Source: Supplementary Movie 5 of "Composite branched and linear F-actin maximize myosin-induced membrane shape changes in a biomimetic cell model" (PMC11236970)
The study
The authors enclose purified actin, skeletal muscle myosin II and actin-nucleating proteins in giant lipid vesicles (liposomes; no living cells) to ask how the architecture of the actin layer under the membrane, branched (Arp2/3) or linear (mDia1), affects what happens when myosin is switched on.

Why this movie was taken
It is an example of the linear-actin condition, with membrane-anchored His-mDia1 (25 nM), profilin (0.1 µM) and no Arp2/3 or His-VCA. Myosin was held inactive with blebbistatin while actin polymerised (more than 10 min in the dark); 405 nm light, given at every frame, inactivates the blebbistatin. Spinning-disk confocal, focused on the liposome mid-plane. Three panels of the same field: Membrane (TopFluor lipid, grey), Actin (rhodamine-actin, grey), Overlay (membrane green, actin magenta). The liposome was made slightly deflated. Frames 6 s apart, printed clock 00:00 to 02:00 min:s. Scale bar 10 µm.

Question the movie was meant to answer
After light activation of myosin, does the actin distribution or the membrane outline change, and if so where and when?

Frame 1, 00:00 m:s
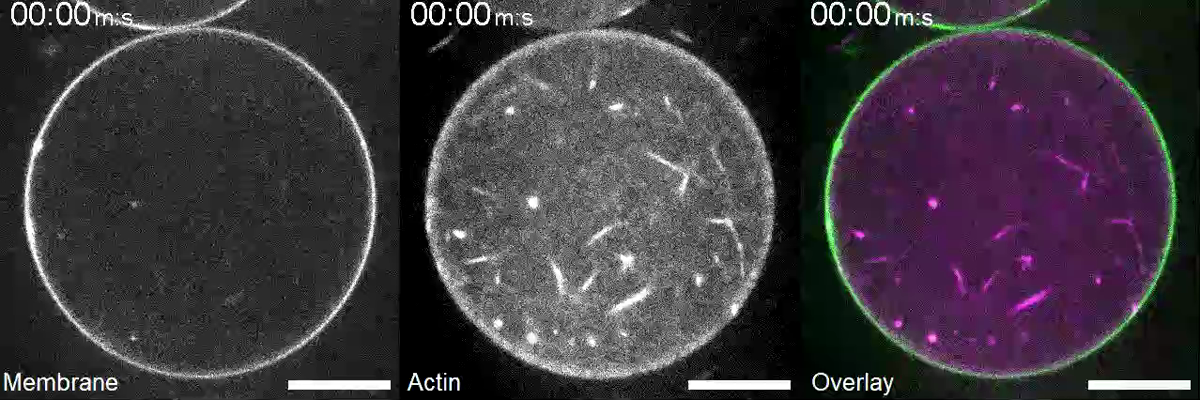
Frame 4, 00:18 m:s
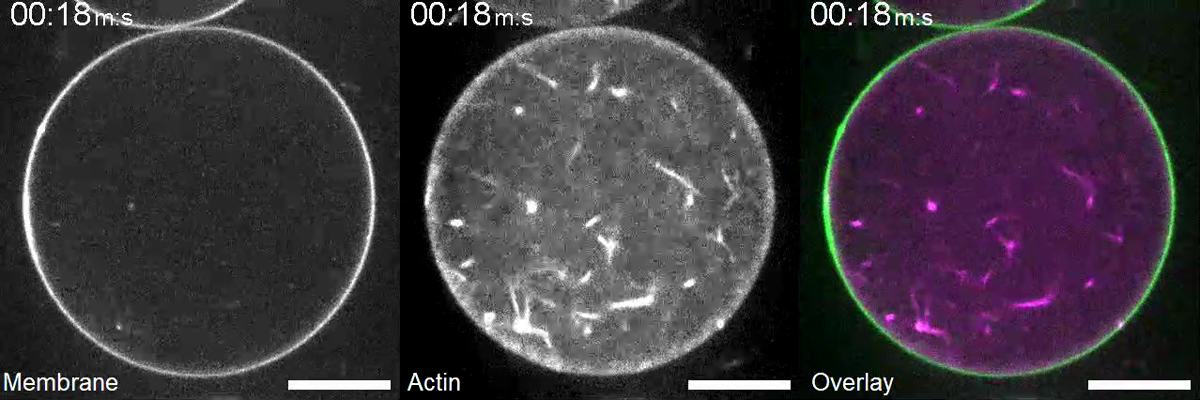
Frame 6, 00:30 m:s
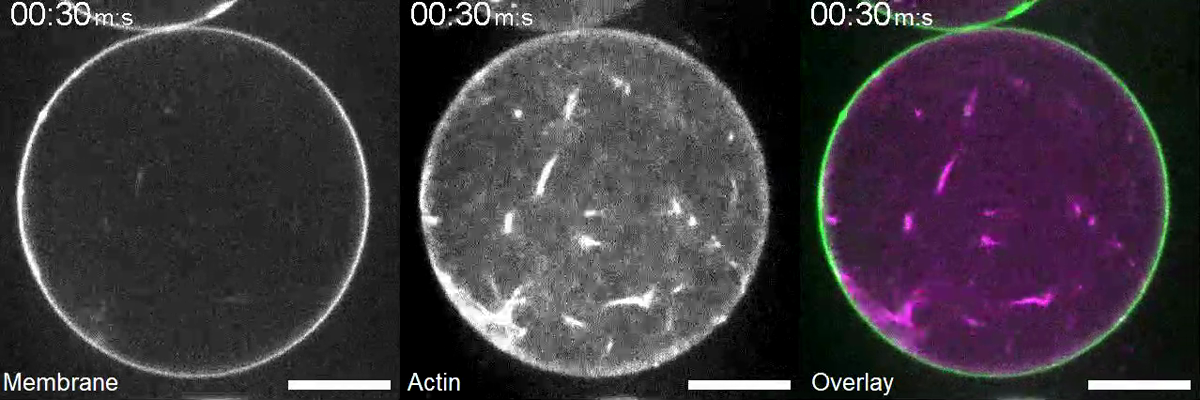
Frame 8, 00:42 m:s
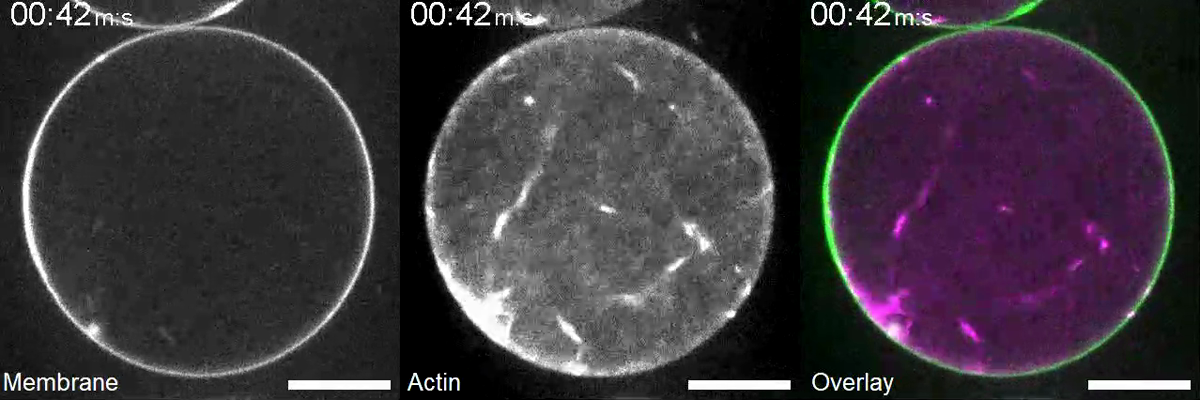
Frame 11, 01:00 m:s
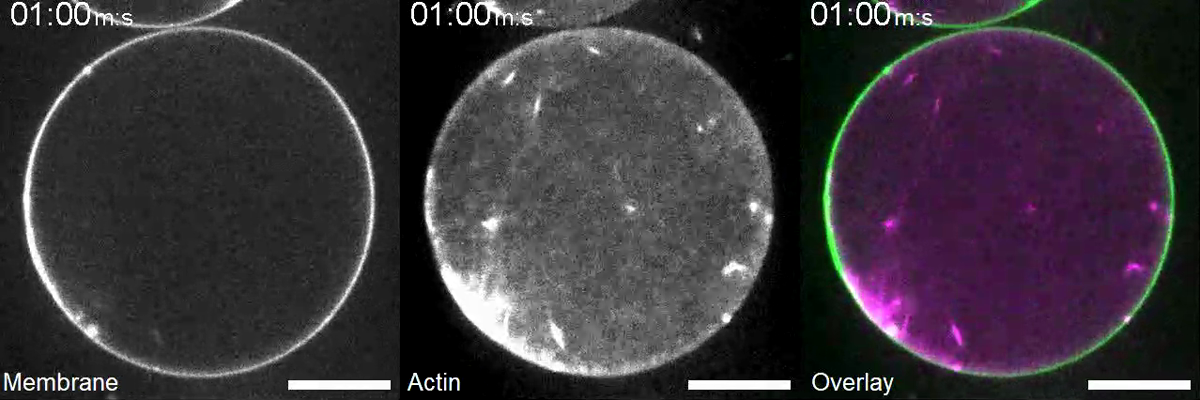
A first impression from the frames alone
Lipid-channel specks coincide with some actin foci: lipid-seeded formin hubs or channel crosstalk. At 00:00 two compact actin foci, one of them the later aster core, have matching specks in the lipid channel. The upper left actin knot also has a faint lipid counterpart from about 01:06 to 01:36. Several bright elongated rods have weak or no visible counterpart, so the match does not look simply proportional to actin, although the actin display saturates. One possibility is that lipid fragments inside the vesicle carry His-mDia1 and nucleate actin with barbed ends at their core, which would predispose them to become asters when myosin is released. Crosstalk is the main alternative and would weaken the story of a lipid speck riding in the aster.

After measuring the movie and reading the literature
Actin clumps show up in the lipid channel
Small specks in the lipid picture do sit on bright actin clumps, but about two thirds of the rods show there faintly too, so part of the match is probably unwanted signal from actin; what the two brightest specks are cannot be told from this movie.

What cannot be tested comes first. There is no single-dye control, mDia1 is not imaged, and actin is clipped at the two key foci. The one linearity test available went against simple bleed-through in this movie: among unclipped actin detections the membrane signal barely follows actin (rho 0.10, p=0.35, n=97; 0.31, n=124).

The specks themselves are real. At 00:00 two stand far above a shifted-mask null on compact actin foci. B lasts five frames and lies at the core when the aster opens at 00:18; A lasts four and fades as its actin becomes a rod. The upper-left knot has a faint counterpart from 01:06 to 01:30.

They are not the only match. In frame 1, 23 of 31 actin objects exceed their null. Over frames 1-7, 67 of 124 detections exceed a stricter null, including 26 of 39 elongated ones; these are repeats of the same objects. Shifting one panel removes the early correlation. Movie 4, the other mDia1 movie, behaves alike (112 of 190 detections, unclipped rho 0.54), and Fig. 2f shows faint rods in the membrane panel. Lipid in the shape of bundles is less likely than leaked actin light (inference). So the general copy is probably an imaging artefact, seen clearly in these two mDia1 vesicles and untested or weak in the other three movies.

A and B exceed that trend, and among clipped objects compact ones are brighter than rods (12 against 8 detections, p=0.016), mostly because A and B recur; Movie 4 shows no such difference (p=0.46). Clipping may hide a higher actin level. Otherwise they may be lipid debris or blebbistatin precipitate: 68 uM was used, above the roughly 10 uM at which fluorescent aggregates form (PMC4886532).

The hub story rests on one event. Of two bright specks, one sat in the aster and one in a rod. The one clear lipid body, in Movie 4, had no compact actin focus in frames 1-4, though bundles touched it. These counts lower the idea without excluding it.

The source text, Figs 2-5 and supplement passages inspected do not mention it. No searched paper describes lipid-seeded formin asters inside vesicles, within open titles and abstracts.

Verdict: observation confirmed; general pattern probably channel leakage; the two bright specks unidentified; lipid-seeded hubs untested and unlikely. A vesicle with rhodamine-actin but no lipid dye, with and without blebbistatin, would settle it.

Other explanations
(1) Lipid debris caught in actin bundles, about 20% for A and B. For: a real bright lipid body lies in the Movie 4 vesicle, and bundles touch or cross it in several frames; A and B exceed the trend. Against: A fades within frames while its actin stays visible.
(2) Blebbistatin precipitate, green-fluorescent, about 20%. For: 68 uM was used; PMC4886532 reports highly fluorescent aggregates above about 10 uM that disturb the GFP channel. Against: untested here, no direct reason to sit in actin foci.
(3) Lipid-seeded His-mDia1 hub that becomes the aster, about 7%. For: B is at the core of the aster, 1 of 2 bright specks. Against: A, 1 of 2, became a rod; the Movie 4 lipid body showed no compact actin focus in frames 1-4. With n=2 specks and n=1 body neither count is decisive; mDia1 and polarity are not imaged.
(4) Noise or compression alone: rejected for A and B, which persist over frames.

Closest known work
Nearest opened: PMC4886532 (passages): blebbistatin forms fluorescent aggregates that disturb the GFP channel; same drug above its solubility, but in cells and fish. PMC9669029 (passages): His-mDia1 on Ni-lipid bilayers with myosin-driven asters; no lipid specks in the passages read. PMC4709586 (passages): actomyosin asters in lipid-bounded droplets; no lipid core in the passages read. PMC6886781 (search opening only): bleed-through gives false-positive detection. PMC11236970: source paper. Left as new: only that an actin copy is visible in this paper's membrane channel, a technical note.

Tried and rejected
Against my reading: unclipped linearity failed in this movie (rho 0.10, p=0.35; 0.31). The frame-5 speck at (184,100) was an outlier in a check but not in a check, so it is no longer counted as a firm excess. Membrane specks without actin exist in frames 1-3 (39 of 70 matched actin, chance 13%), probably compression noise. Late pixel correlations of 0.58-0.69 are partly broad shape, since shifted controls reach about 0.3. Knot tracking failed after frame 12, so crops were used. Channel offsets up to about 5 px against motion gave no clear answer. Lumen level over time not used because the rim bleaches too. Speck counts in Movies 2, 6 and 7 mainly detect noise. A check returned nothing and was rerun (33).

